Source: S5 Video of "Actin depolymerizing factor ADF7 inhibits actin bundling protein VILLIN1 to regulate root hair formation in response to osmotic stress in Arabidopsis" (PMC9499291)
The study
The authors use Arabidopsis thaliana mutants and overexpressing lines to test what two actin-binding proteins, ADF7 (an actin-depolymerizing factor) and VLN1 (a villin), do to actin filaments in roots, and how this relates to root hair formation and osmotic stress.

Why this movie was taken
It is the wild-type (Col-0) example from a set following single actin filaments in living root epidermal cells, for comparison with mutants. The cells are in the elongation zone of the root apex. Actin filaments are labelled with fABD2-GFP (green) and imaged by laser scanning confocal microscopy with a 100x oil objective, one image every 3 s. Single panel; the printed clock runs from 306 s to 327 s (8 frames); what time zero refers to is not stated. The coloured dots are overlays added along filaments, not fluorescence; the paper does not explain their colours. The white bar is probably 10 µm (the value given for the matching figure; not stated for the video).

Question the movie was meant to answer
How do the marked actin filaments behave, individually and relative to their neighbours, over this interval in a wild-type root cell?

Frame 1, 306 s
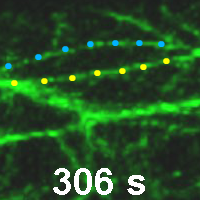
The cortical cytoplasm of an elongating root epidermal cell holds a two-tier actin network: thick bundles, which in plant cells generally serve as tracks for myosin-driven transport, and finer filaments that turn over within seconds to minutes. Known work gives the two proteins opposing leanings: ADF-family proteins mostly sever and depolymerize filaments, though some, including ADF7, do so weakly, while villins such as VLN1 bundle and stabilize them. Filaments that meet can also be zipped together by crosslinkers, or be moved by myosin and streaming cytoplasm. This wild-type cell sets the baseline for how often such events happen when both proteins are present.

fABD2-GFP binds along F-actin, so its intensity roughly reports how many filaments lie together. Here a strong, branched bundle crosses the cell, probably many filaments thick, and thinner strands leave its junction. Above it run the two marked filaments, both far dimmer and so either single or only lightly bundled. One bows gently; the other is straighter and seems to leave the thick bundle at one end. They are separated by a clear strip of cytoplasm along most of their length and converge toward a brighter strand at the other end. That convergence is where zippering could start, but a single frame cannot show whether they are moving, growing or breaking.

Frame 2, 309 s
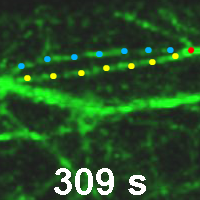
The two marked filaments have drawn together, and at one end they now meet, the first sign that the pair may be bundling. The gap between them has shrunk by roughly a third to a half along much of their length in 3 s, and most at the converging end, where the red dot marks a shared, bright fABD2-GFP strand. Part of that strand was already bright at 306 s, so the filaments may be joining an existing bundle.

The upper filament does most of the approaching, losing much of its bow. The lower one and the thick bundle shift slightly together, keeping their spacing, so drift of the whole network cannot explain the closure.

Straightening suggests the upper filament is being pulled sideways, probably by crosslinkers such as villins zipping outward from the junction, though myosin or streaming could bring it there first. Overlap at this resolution does not prove crosslinking. Its patchier signal near the junction could be thinning or a focus change; no clear break is visible.

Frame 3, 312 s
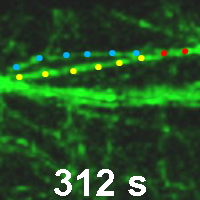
The two marked filaments are zippering together: their meeting point has advanced along the pair in 3 s, and the shared stretch now carries two red dots instead of one. Near the junction the gap closes, while farther away the spacing hardly changes. That pattern favours crosslinking that spreads from the contact, as villins such as VLN1 could provide, over sideways drift of whole filaments. This time the lower filament moves more, rising to meet the upper one as it dips slightly. The lower filament also looks brighter and more continuous, perhaps from added filaments or better focus.

The thick bundle is remodelling too. Its bend has straightened toward the pair, its side branch has largely disappeared from view, and parallel strands are now resolved within it. Loss of a tethering branch could have released tension, or myosin and streaming could have shifted the bundle. A dim gap partway along might be a break, but strands leaving focus would look the same.

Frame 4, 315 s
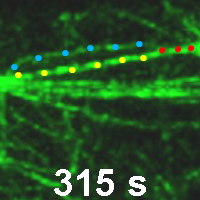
The zippering has partly reversed. Just behind the junction the gap between the two marked filaments has more than doubled in 3 s, while near their far ends it hardly changes. The upper filament does most of the moving, swinging outward as the lower one stays almost in place. The contact it made with the lower filament at 312 s is lost, so the meeting point retreats along the pair, by roughly 3-4 µm if the bar is 10 µm. The outer stretch holds: the third red dot lies within the part already shared. The lost contact was therefore probably weak, with few crosslinks, and myosin or streaming could have peeled it open. The upper filament is very faint where it approaches the junction, but a dim band still leads to the shared strand, so it is probably attached there, perhaps dipping out of focus.

The thick bundle now looks splayed into several parallel strands, perhaps loosening or flattening into the focal plane. Strands now span the dim gap seen at 312 s and a thin side branch is visible again, so neither a break nor a lost tether is now well supported; focus changes explain both better.

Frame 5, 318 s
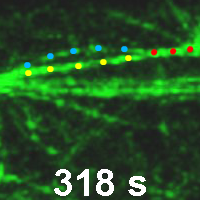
The marked pair is zippering again, now from both ends. The spacing falls by roughly a third near the junction and at the end by the thick bundle, but only slightly in the middle, leaving a shorter, spindle-shaped gap. Near the junction the upper filament swings back toward the lower one, and the shared stretch regains roughly 2-3 µm (if the bar is 10 µm), most but not all of what it lost at 315 s. An fABD2-GFP-bright segment of the upper filament is visible beside the meeting point, which supports the view that it stayed attached at 315 s but was dim or out of focus. The reversal thus looks like a brief fluctuation on a held contact, as few, reversible crosslinks would allow; villin is a candidate that this movie cannot test.

At the other end, the lower filament rises and brightens into a thicker strand, perhaps by gathering filaments from the bundle, which also shifts slightly toward the pair. The upper filament looks patchier, which could mean severing or uneven focus. Many fine filaments below have changed position or faded within 3 s, so the thinner tier is the more labile one.

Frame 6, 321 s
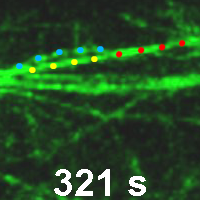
The marked pair zippers rapidly from the junction: in 3 s the meeting point advances far along the filaments, lengthening the shared stretch in view by more than half. Newly joined segments form one strand whose fABD2-GFP signal is brighter and more even than either open arm, as expected when filaments lie together. Both filaments converge where they have just joined, while farther back the lower one does most of the approaching.

The earlier peeling thus did not prevent bundling; close alignment may let reversible crosslinks accumulate, with villin a candidate. Closure also continues, more slowly, toward the thick-bundle end, where the gap narrows by about a quarter; the two arms are now close to parallel, with a narrow, fairly even gap along the part still open. The shared strand and thick bundle also shift upward together, suggesting network movement by streaming or myosin, but this cannot explain the pair's closure.

Part of the thick bundle appears more compact, while a faint strand now lies beneath the shared stretch, either peeled away or newly in focus.

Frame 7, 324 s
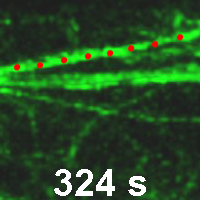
The two marked filaments finish zippering: the last open stretch closes within 3 s, and red dots now follow a single strand back to the thick-bundle end. Because the open arms were already close and nearly parallel, they may have come together sideways along their length as much as from the fork. Loss of the upper filament by severing could also leave one strand, and position alone does not exclude this, since the strand runs close to where the lower filament would lie after the network's drift. Its fABD2-GFP signal is the better guide: it is broader and about 1.4 times that of the lower arm, close to the two arms added together, which favours merging. Small bumps on its upper edge suggest packing is still loose or uneven.

The shared strand and thick bundle shift upward together again, most at the junction end, probably through streaming or myosin. If the pair merged, the upper filament therefore did most of the closing. Fast closure after the earlier hesitation fits crosslinks building up along aligned filaments, though villin's role remains untested.

The gaps between the thick bundle's splayed strands also fill in along its middle. Below, one long fine filament persists while its side branch fades, so not all thin filaments are equally short-lived.

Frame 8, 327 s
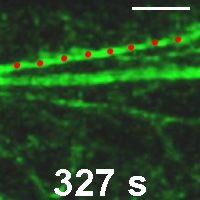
The new bundle holds: the two marked filaments stay together as one strand for a second consecutive frame, with no reopening like that at 315 s. Its total fABD2-GFP signal along the middle hardly changes, so neither filament has obviously been lost. The strand is narrower toward the thick-bundle end and just short of the former junction, where filaments may be packing more tightly, but in between its width changes little. There, faint tufts on its upper edge show that some filaments remain outside it, and a separate fine strand still runs beneath it toward the former junction.

The thick bundle compacts as well, its lower splayed strands closing into a narrower band, perhaps through crosslinking or a focus change. The long fine filament below loses its kink and moves toward the thick bundle as the branch beside that kink fades, perhaps because a tether was released.

Over 21 s, this wild-type cell thus bundles the pair through contact, brief peeling and fast closure. Villin could supply the crosslinks and ADF7 could influence turnover, but only comparison with the mutants can test either role.

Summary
The cortical actin of this wild-type root cell has thick bundles, which generally serve as myosin tracks in plant cells, and finer, more changeable filaments. Crosslinkers such as villins can bundle filaments, ADFs can promote their turnover, and myosin or streaming can move them.

At 306 s two dim marked filaments, single or lightly bundled, lie apart along most of their length. They approach and meet at one end by 309 s, and the contact extends by 312 s, when the lower filament's signal also roughly doubles, through added filaments or focus. At 315 s the newest contact peels open and the meeting point slips back, and by 318 s the filaments are closing again. Zippering then resumes quickly: the shared stretch lengthens by more than half by 321 s, and the last open stretch closes by 324 s. The merged strand persists to 327 s with little change in signal. Meanwhile the thick bundle loses its bend, splays into parallel strands and becomes compact again, and much of the fine network below fades, through turnover, bundling or a focus change.

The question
The movie answers partly. It shows clearly that two neighbouring filaments converge and appear as one strand: they are separate along most of their length at 306 s, joined at one end at 312 and 318 s, joined further along at 321 s, and together at 324 and 327 s. Joining spreads mainly from one contact and includes a brief reversal at 315 s. The merged strand carries about 1.4 times the signal of the lower arm just before closure, close to both arms combined, which favours bundling over loss of one filament. Touching followed by zippering is also described for single filaments in Arabidopsis guard cells (PMC8578381).

Individually, both filaments bend and move sideways, but neither shows clear growth, severing or shrinkage. Crosslinking is inferred, because resolution and focus limit the view. One event cannot give a wild-type frequency or assign roles to VLN1 or ADF7. In the companion movies the *adf7-2* pair also merges, while the *vln1-2* and *adf7 vln1* pairs stay marked as separate for 57 and 39 s; these single examples are suggestive only.

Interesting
1. Joining is intermittent. If the bar is 10 µm, the meeting point advances roughly 2 µm/s from 309 to 312 s, slips back, then advances at a similar speed from 318 to 321 s. The remaining stretch closes faster, at 4 µm/s or more if by zippering, but those arms were already nearly parallel and may have merged sideways. Crosslinks may accumulate once filaments align, or streaming may push the arms together. I am confident of the pause and fast finish, not their cause. Faster imaging of many events, in *vln1* mutants and with myosin inhibited, could separate these.

2. The thick bundle straightens and shifts several micrometres toward the pair, becoming nearly parallel to it. Shared tension or flow could align the whole network and so promote bundling. The movement is clear; the causal link is a guess. Tracking organelles alongside actin, or cutting the bundle by laser, would test it.

3. A fine strand lies beneath the joined stretch from 321 s and stays separate at 327 s. It may have peeled away or escaped crosslinking, or simply entered focus. Confidence is low. Rapid z-stacks with labelled VLN1 could show whether it lacks the crosslinker.

